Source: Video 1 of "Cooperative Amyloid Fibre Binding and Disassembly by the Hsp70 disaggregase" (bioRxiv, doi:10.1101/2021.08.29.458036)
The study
The authors use atomic force microscopy (AFM), electron microscopy, TIRF fluorescence and binding assays to study how a set of human chaperones acts on amyloid fibres assembled in vitro from purified α-synuclein. No cells are present.

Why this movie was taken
It follows the same fibres in liquid before and after chaperones are added. Fibres were adsorbed on mica, and the remaining surface was coated with PEG-PLL to reduce non-specific protein binding. Hsc70, DNAJB1 and Apg2 (molar ratio 1:0.5:0.1, Hsc70 at 0.75–1 µM) were injected with ATP at time 0; the label "+Hsp70/40/110" refers to these three proteins. Single panel. There is no fluorescence: colour shows height above the coated mica, from black (0 nm) to white (26 nm). The clock is in hours:minutes:seconds and runs from -00:15:07 to 01:56:28, which over 138 frames is about 1 min per frame. Scale bar 250 nm.

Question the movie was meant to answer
Does the shape, height or length of individual α-synuclein fibres change after the chaperones and ATP are added, and if so when, where and how?

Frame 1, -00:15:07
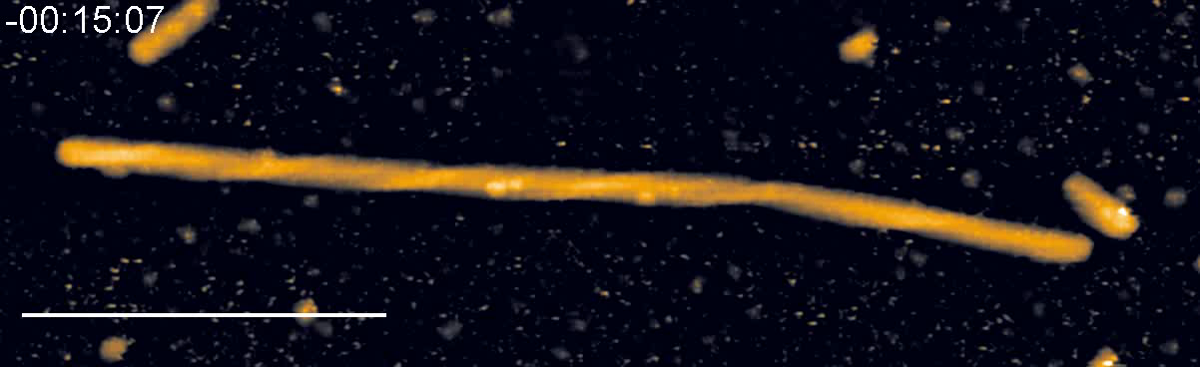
The α-synuclein fibre is bare and intact, with no chaperones present yet. It is a stack of thousands of α-synuclein molecules whose β-strands hydrogen-bond along the fibre axis, forming a stiff core from which the disordered protein tails project. Here one fibre about 0.7 µm long and roughly 21 nm in apparent width runs unbroken between two blunt ends. It is not uniform: it is tallest along roughly the first 100 nm from one end, and lowest and slightly narrower around its gentle bend, where it still looks like a continuous core rather than a break. Oblique ridges along it probably reflect protofilaments twisting around each other. Two taller spots near the middle and the side bump near the tallest end could be attached aggregates or irregular packing. A second fibre end and a short fragment lie nearby; the small, low particles are probably stray protein or roughness in the coating.

The experiment asks whether chaperones can take apart such a stable assembly. From other work, DNAJB1 binds the fibre and recruits Hsc70, stimulating its ATP hydrolysis so that it clamps onto α-synuclein; Apg2 exchanges ADP for ATP, releasing Hsc70 for further cycles. Crowded Hsc70 is thought to pull molecules out of the fibre (PMC11955550). Binding alone should add height or width, whereas disassembly should shorten, break or thin the fibre. These 15 minutes before injection provide the baseline for both, including unevenness the fibre already has.

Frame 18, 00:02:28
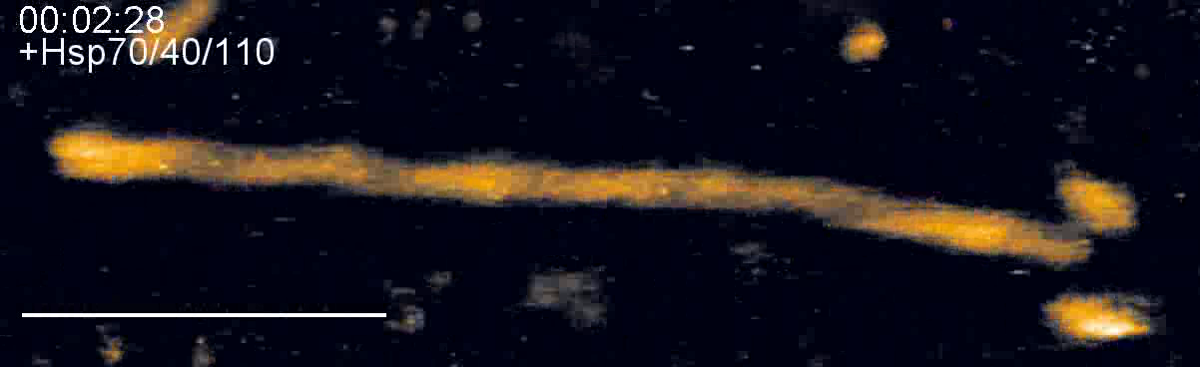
Chaperones are probably now gathering on the fibre, which has not come apart. Without them it was stable: over about 14 minutes of scanning it kept its length, smooth outline and blunt ends, so scanning alone did not erode it. By two and a half minutes after injection the whole fibre is wider and fuzzy-edged, about 23–34 nm across instead of 21, and the short fragment has broadened too. The widening is greatest at the end that was already tallest when bare. The crest of the fibre has not risen; almost everywhere it reads lower than before. Mobile proteins held on the flexible α-synuclein tails, where DNAJB1 is known to bind (PMC11955550), could look like this, because the tip can push through soft material to the core. However, the image is also blurrier, so a changed tip or scan could both broaden and lower the fibre, and height alone cannot tell DNAJB1 from Hsc70.

The fibre still spans its original length with no gap. Its end near the short fragment looks especially low, but one frame cannot show whether α-synuclein has been lost. The fragment below that end was already moving before injection, so it is loosely held rather than chaperone-released.

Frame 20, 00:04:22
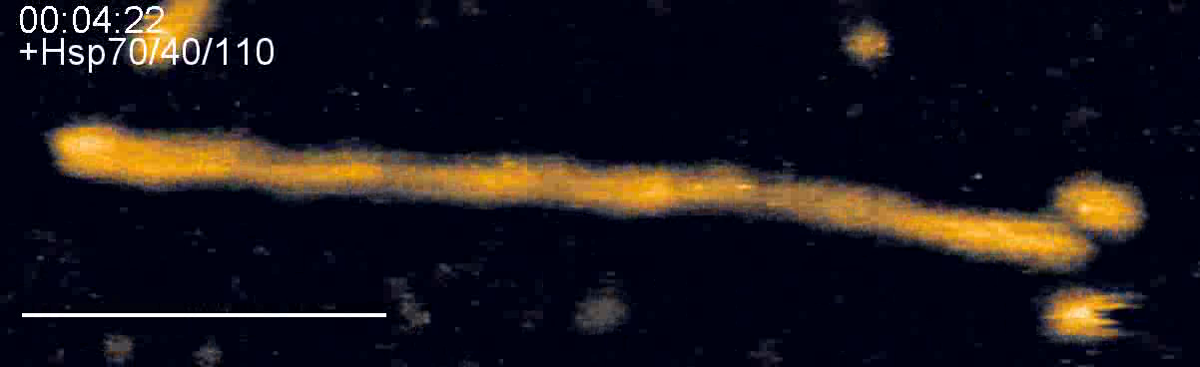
The fibre is still gaining bound material, most likely chaperones, and has not begun to shorten. Over these two minutes it widens further, to about 36 nm at its tall end and 26–31 nm along most of the rest, against 21 nm when bare. Its crest is still no higher than the bare fibre's, so what is added looks soft and loose rather than stiff. By 00:04:22 the end beside the short fragment returns to about its bare height and becomes wider without retreating. A core that had lost α-synuclein would not refill in this way, so its earlier low reading was probably poor tracking of a soft surface. The neighbouring fragment also swells and rounds. A small isolated particle nearby does not broaden similarly, so a blunter tip is unlikely to explain all the growth.

The material remains uneven. One patch near the middle stands out at 00:03:25 and persists into the next scan, while the stretch beyond it, which was already the lowest part of the bare fibre, stays low. Local clusters of Hsc70 recruited by DNAJB1 could produce such patches, though height cannot identify the proteins. The loosely held lower fragment now looks torn along one side, probably because it moves under the tip, so this is not evidence of disassembly.

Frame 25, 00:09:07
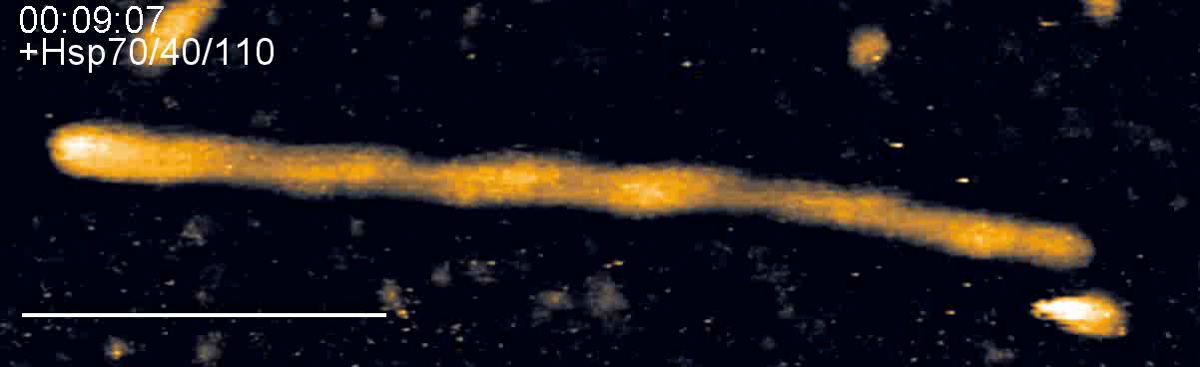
The long fibre keeps both ends in place and stays continuous, so nine minutes of chaperones and ATP have caused no visible shortening or break. Bound material, probably Hsc70 recruited by DNAJB1, is becoming more clustered. The tall end rises above its own bare height for the first time and is now about 36 nm wide, so this end is truly gaining material. Two swellings near the middle stand out and recur across several scans; taller spots sat in the same two places on the bare fibre, so the chaperones may be gathering on pre-existing irregularities. The low stretch beyond the second swelling was also the lowest part of the bare fibre. Because the fibre spans these dips, they look more like its own relief under a sparser coat than new loss of core, though height cannot exclude local thinning.

The short fragment beside the far end is gone. It narrows slightly, is caught as streaks in two successive scans, and is absent by 00:08:10. Such streaks mean it was moving under the tip, so it more likely detached than dissolved; chaperone binding may have loosened its grip on the mica. The lower fragment becomes taller and changes shape, perhaps by tilting, loading chaperones or capturing its neighbour.

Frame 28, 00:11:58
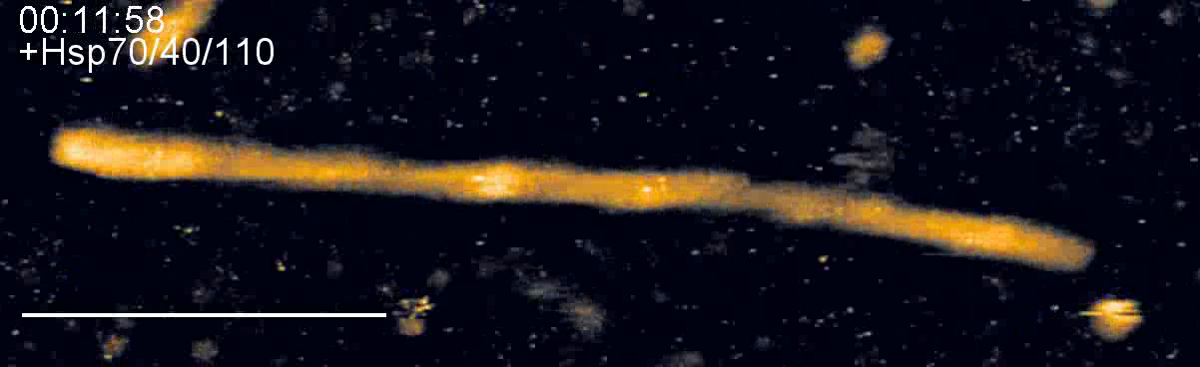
The long fibre stays continuous with both ends in place, but the material on it is redistributing and partly thinning. The tallest end loses its peak, and the coat slims along the whole fibre, from about 36 to 31 nm at the tall end and from roughly 30 to 25 nm elsewhere. The two middle swellings flatten, then show by 00:11:58 as narrow tall spots. These lie where taller spots already sat on the bare fibre, so they are probably pre-existing features showing through a thinner coat. Bound chaperones, probably Hsc70 cycling with ATP, may therefore be exchanging rather than simply accumulating. The latest scan also looks crisper, so a tip change could explain some of the slimming.

The end beside the lower fragment becomes lower and slightly tapered by 00:11:58, without retreating. This could be lost coating or the start of α-synuclein removal; the earlier recovery there favours caution. The low stretch beyond the second swelling persists, still bridged by fibre.

The lower fragment is dragged into a tall streak, looks torn at 00:11:01, then appears smaller and rounder. It was already loose, so pivoting or detachment of attached material under the tip is likelier than chaperone disassembly.

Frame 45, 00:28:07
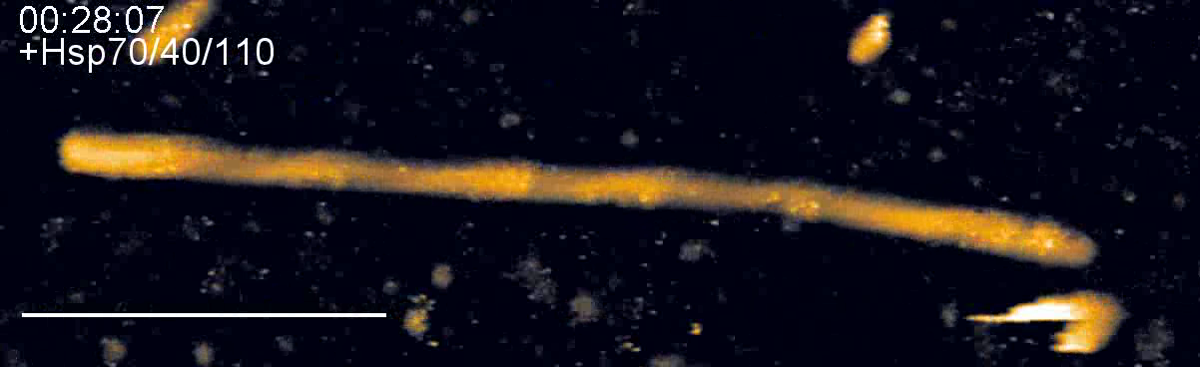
The long fibre has reached a near-steady coated state: 28 minutes of chaperones and ATP have produced no visible shortening, gap or fragmentation. Both ends stay in place within the small scan-to-scan shifts. The fibre is about 29 nm wide along its tall end and 21–24 nm elsewhere, so the tall end keeps most of its added width while the rest has slimmed close to its bare 21 nm. The end beside the lower fragment remains somewhat low but does not retreat, and taller spots appear just behind it by 00:28:07, so its earlier lowering looks more like changing coverage than the start of α-synuclein removal.

Tall spots along the fibre come and go, while broader high and low stretches recur in similar places, roughly 100–150 nm apart. Most of the dips fall where the bare fibre already dipped, so this pattern is largely the fibre's own relief, perhaps set by its twist, seen through the coat. Bound chaperones probably keep exchanging over it, and preferred binding sites need not be invoked. If Hsc70 is cycling here, it has not visibly extracted the core.

The lower fragment swings between orientations, and the tip drags it into a tall, torn shape. Because it looks large again, its earlier shrinkage was probably reorientation, not loss of material. The small particle on the opposite side of the fibre becomes taller and more elongated by the end, perhaps by binding chaperones or tilting.

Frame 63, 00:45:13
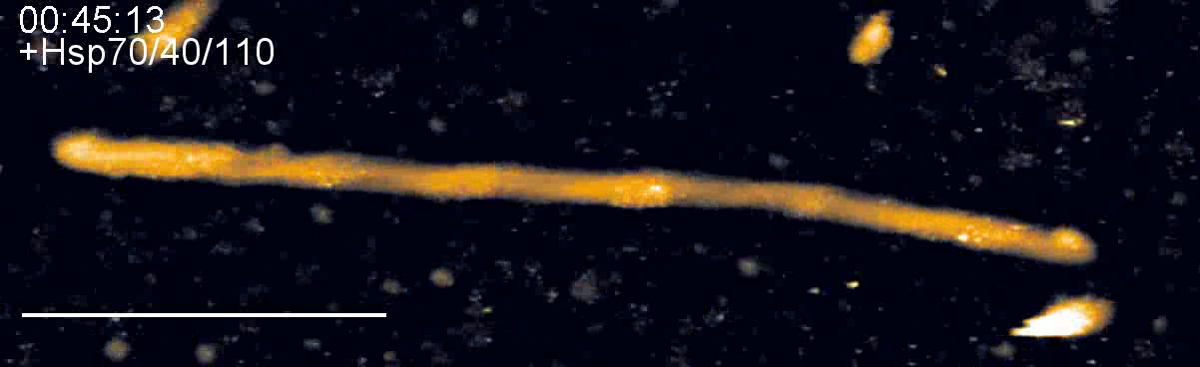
The long fibre still resists disassembly at 45 minutes: it has no gap and neither end has retreated, even though the material on it keeps rearranging. The clearest change is at the end beside the lower fragment. This end stays low and smooth until 00:39:31, then carries a rounded knob on one side by 00:42:22, still there at 00:45:13. The knob is probably a local chaperone cluster, or a captured particle. A fibre end exposes the last α-synuclein layer, so crowded Hsc70 could plausibly begin pulling there, but binding is all that is visible.

At the opposite end, the broad tall stretch fluctuates from scan to scan, with its tip standing out in some scans, but it shows no lasting gain or loss of height and does not retreat. This again looks like shifting coating. The mid-fibre swellings and the low stretch beyond them recur, as expected if they follow relief already present on the bare fibre.

The lower fragment loses its hooked shape between 00:33:49 and 00:36:40 and becomes compact and very tall, probably by reorienting or shedding a loose piece under the tip.

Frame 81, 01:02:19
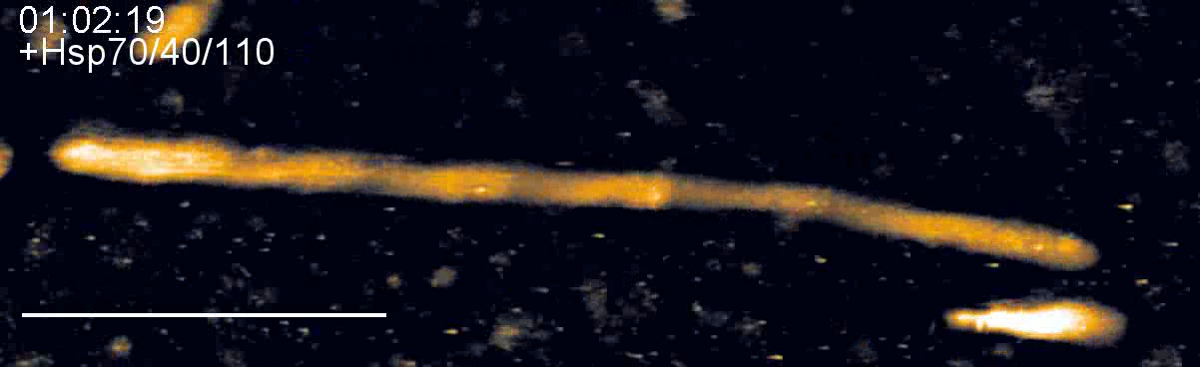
After an hour with chaperones and ATP, the long fibre is still whole, with both ends in place and no gap, so turnover of its coating continues without visible loss of core. The knob at the end beside the lower fragment is gone by 00:48:04, leaving that end smooth. A patch is back by 00:50:55, stretches into an oblique ridge slightly further in by 00:59:28, then flattens. This reversibility fits a chaperone cluster that exchanges or shifts along the fibre, and argues against a firmly captured particle.

The opposite end had kept a steady height for most of the hour, but it jumps in the last scan: by 01:02:19 roughly its outer 100 nm stands taller than at any time since 00:09:07. A sudden burst of chaperone binding could do this, and so could the start of lifting off the mica. The second mid-fibre swelling still drops sharply to the low stretch beyond it, a boundary that holds while the small spots change.

The small particle across from the lower fragment vanishes between 00:48:04 and 00:50:55 without shrinking in the scans before, so it more likely detached than dissolved. The lower fragment keeps swinging and deforming under the tip.

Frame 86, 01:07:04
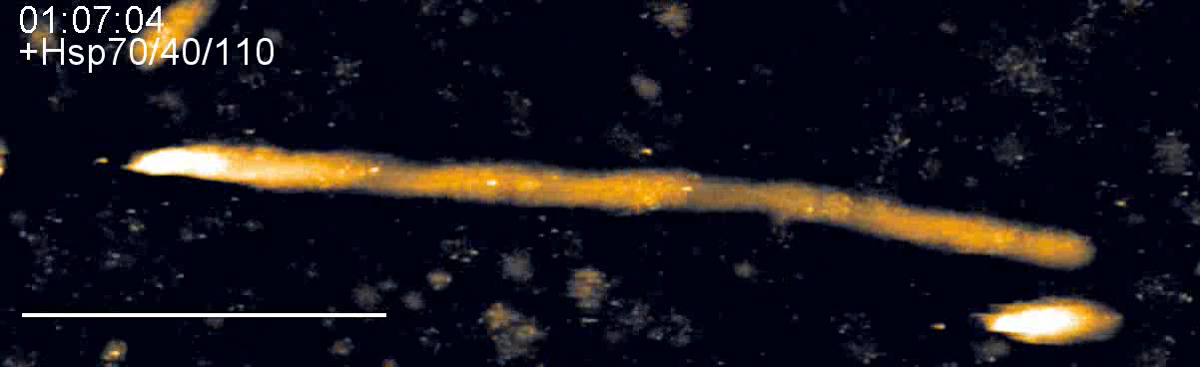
The fibre's tall end, opposite the lower fragment, has changed abruptly and may be starting to come apart. It was blunt at 01:02:19. By 01:03:16 it is a narrow, tapered point backed by a very tall stretch, with raised height reaching some 150–200 nm into the fibre, and this shape persists for about three minutes. By 01:07:04 the point is gone, leaving the visible end roughly 50 nm further in, with only a small speck beyond it. This is the first apparent shortening, and it came in a step rather than gradually.

Crowded Hsc70 may have pulled at this exposed end and loosened its α-synuclein, so that tallness marks dense chaperones on a weakened core. But the loosely held fragment tapers similarly under the tip, so the end may simply have detached from the mica and lifted, with its length intact. The height jump at 01:02:19 may have been the first sign of either. Whether the end reappears will help decide.

The rest of the fibre keeps its length, coating pattern and opposite end, so any loss is local.

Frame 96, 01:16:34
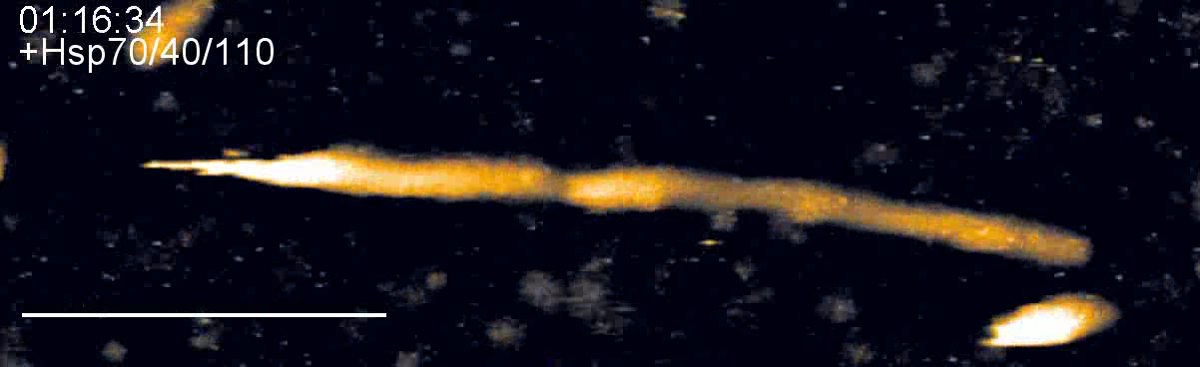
The fibre's tall end is behaving as a loosely held segment, with a possible real loss only at the end of this interval. The point that vanished at 01:07:04 regrows unevenly over three scans and by 01:09:55 reaches about 40 nm beyond that position, so the earlier shortening was probably mostly lifting or bending under the tip. It then draws back through 01:14:40, leaving specks beyond it, and extends again as a thin point at 01:15:37. By 01:16:34 only a spike remains where the fibre had been broad, and full width begins roughly 100 nm further in. This could be a longer lifted segment, or α-synuclein being stripped by crowded Hsc70; the spike resembles tip dragging, so I favour neither yet. Meanwhile the tall zone has spread further inward along the fibre.

A second change is in mid-fibre, where a sharply bounded, taller block about 70 nm long appears within one scan at 01:09:55 and persists. It lies on the second swelling. The notch on its side toward the tall end deepens by 01:16:34 but stays bridged. The block is probably a dense chaperone cluster; the notch may be sparse coating or a weakened core. The opposite end holds its position.

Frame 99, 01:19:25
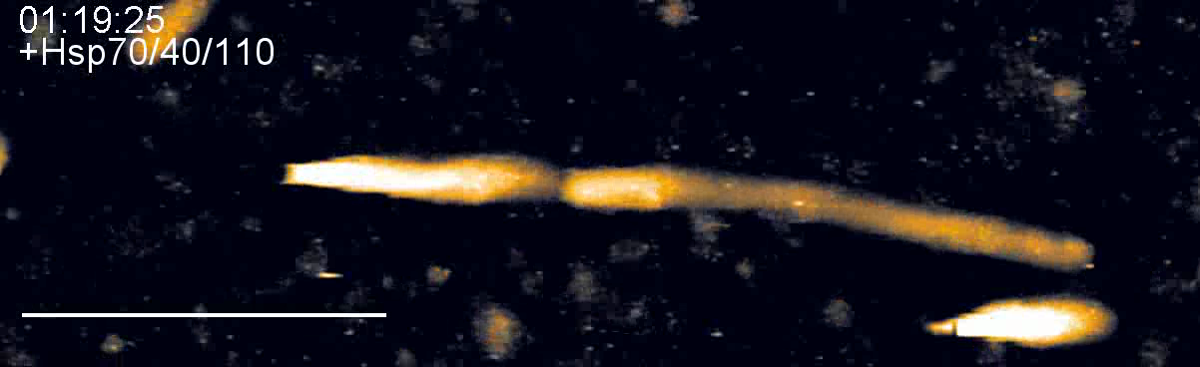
The fibre has probably begun to lose α-synuclein from its tall end. The thin spike is gone within one scan, leaving only specks along its line at 01:17:31 and bare surface in the next two scans. The new end holds for about a minute, looking frayed into two points at 01:18:28, then draws back roughly another 15–20 nm by 01:19:25. The fibre now ends about 100 nm short of the spike's tip without regrowing, so I now lean toward real loss, perhaps of loosened protofilaments that crowded Hsc70 pulled apart.

Lifting is not excluded, because the loose fragment tapers in the same direction under the tip and recovers between scans. The end segment also grows tall further inward, nearly to the mid-fibre notch, which could be denser chaperone coating or a segment coming off the mica. The notch sharpens but stays bridged, so the fibre has not visibly broken there. The opposite end holds its position, so any disassembly is one-sided.

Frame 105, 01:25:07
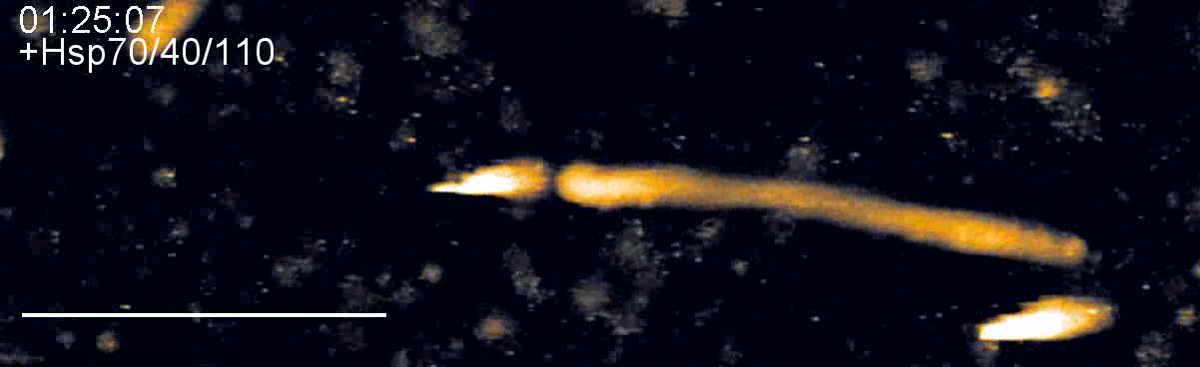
The fibre has probably broken at the mid-fibre notch, and the segment beyond it, toward the tall end, is shrinking. That segment first regrew about 45 nm as a thin spike by 01:21:19, so part of the earlier shortening was lifting or bending. It then drew back unevenly: it was frayed at 01:22:16, narrowed to a spike by 01:24:10, and lost roughly 70 nm in the next scan. About 80 nm remains, against 190 nm at 01:19:25. Before this loss the segment had become very tall almost up to the notch, as the stretch outside it did before it disappeared.

Over the same minutes the notch's bridge faded, nearly to the level of the surface at 01:21:19, and it stays a dark gap about 10 nm wide with only a faint residue at 01:25:07. So narrow a gap may be partly filled by the width of the tip. Crowded Hsc70 may have cut the weakened core there and be stripping protofilaments unevenly, which would explain why thinning precedes loss. However, a severed segment would also lift and swing under the tip, so its true length is uncertain.

The block beyond the gap now has a rounded end, and the rest of the fibre keeps its length, so damage is still confined to one side.

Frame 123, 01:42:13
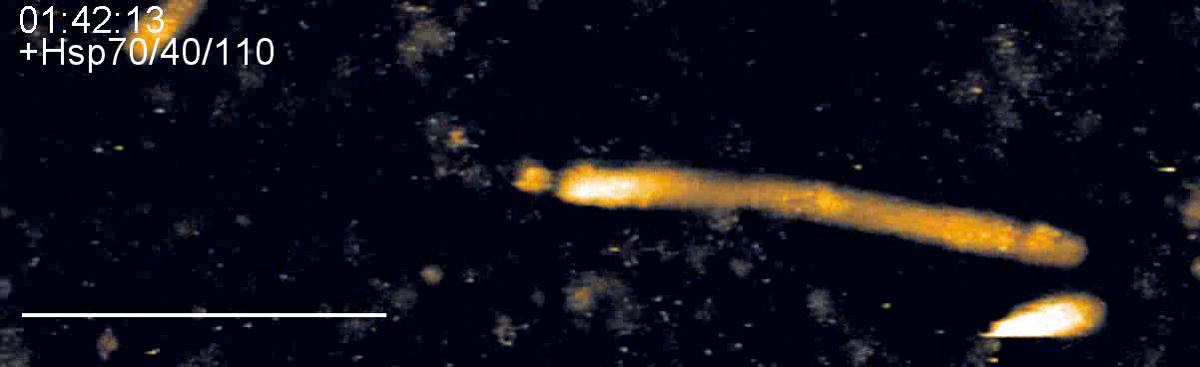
The fibre's broken-off end segment is probably being worn down to a remnant, while the main fibre holds its length. The segment measures about 80 nm at 01:25:07 and is a low, frayed 45 nm by 01:27:58. It then kinks sideways, regains about 65–75 nm and much of its height at 01:36:31, and ends as a rounded knob of roughly 25 nm. The narrow gap remains at most times, but at 01:40:19 a thin join spans it before it opens again. A slender connection may therefore survive, or the loose segment may be pushed against the main fibre by the tip; the sideways kinking favours a segment at least largely free.

The regrowth shows that part of the shortening was lifting or bending. The lower fragment makes the same point: it collapses to a low sliver at 01:33:40, then recovers. Still, the decline suggests crowded Hsc70 is extracting α-synuclein from this piece.

The fresh end at the gap does not retreat, so a new end alone does not trigger rapid loss. The block behind it grows taller over these minutes, possibly by loading more chaperones, yet keeps its length. Near the opposite end, a shallow dip and an adjacent taller patch appear by 01:42:13, probably uneven chaperone coating; calling it a second weak point would be premature.

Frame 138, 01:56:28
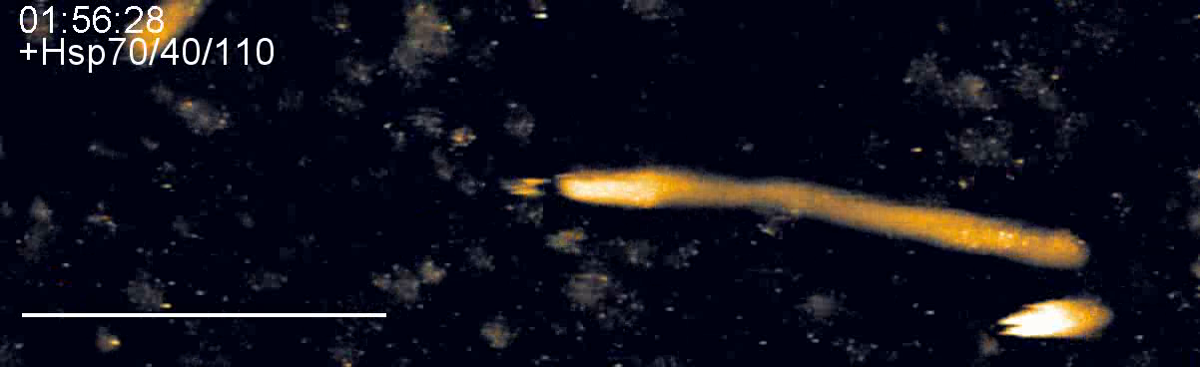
The broken-off segment has dwindled to a thin, unstable remnant, while the main fibre keeps both ends to the last scan. At 01:44:07 the remnant's knob carries a spike and almost touches the main fibre; it then narrows, and from 01:50:46 shows mostly as thin streaks. Streaking means it moves under the tip, so I cannot separate continued α-synuclein extraction by Hsc70 from loosening off the mica. The gap clears to almost bare surface at 01:45:04 and again from 01:53:37, the strongest sign yet that the core is severed there.

The dip near the opposite end is filled in by 01:44:07, so it was uneven coating rather than a second weak point. The main fibre slims in the last minutes, most in the stretch beyond the tall block, from about 25 to 20 nm wide. Its crest there does not fall, so this looks like coat being shed, or a sharper scan, rather than thinning of the core. The block stays very tall without shortening.

About 365 nm of the original 0.7 µm remains continuous. After over an hour of coating without shortening, loss came from one end, in bursts and through a probable break. This fits local, cooperative disassembly, although tip forces may have contributed. The lower fragment shrinks and recovers again, so its changes remain mostly movement.

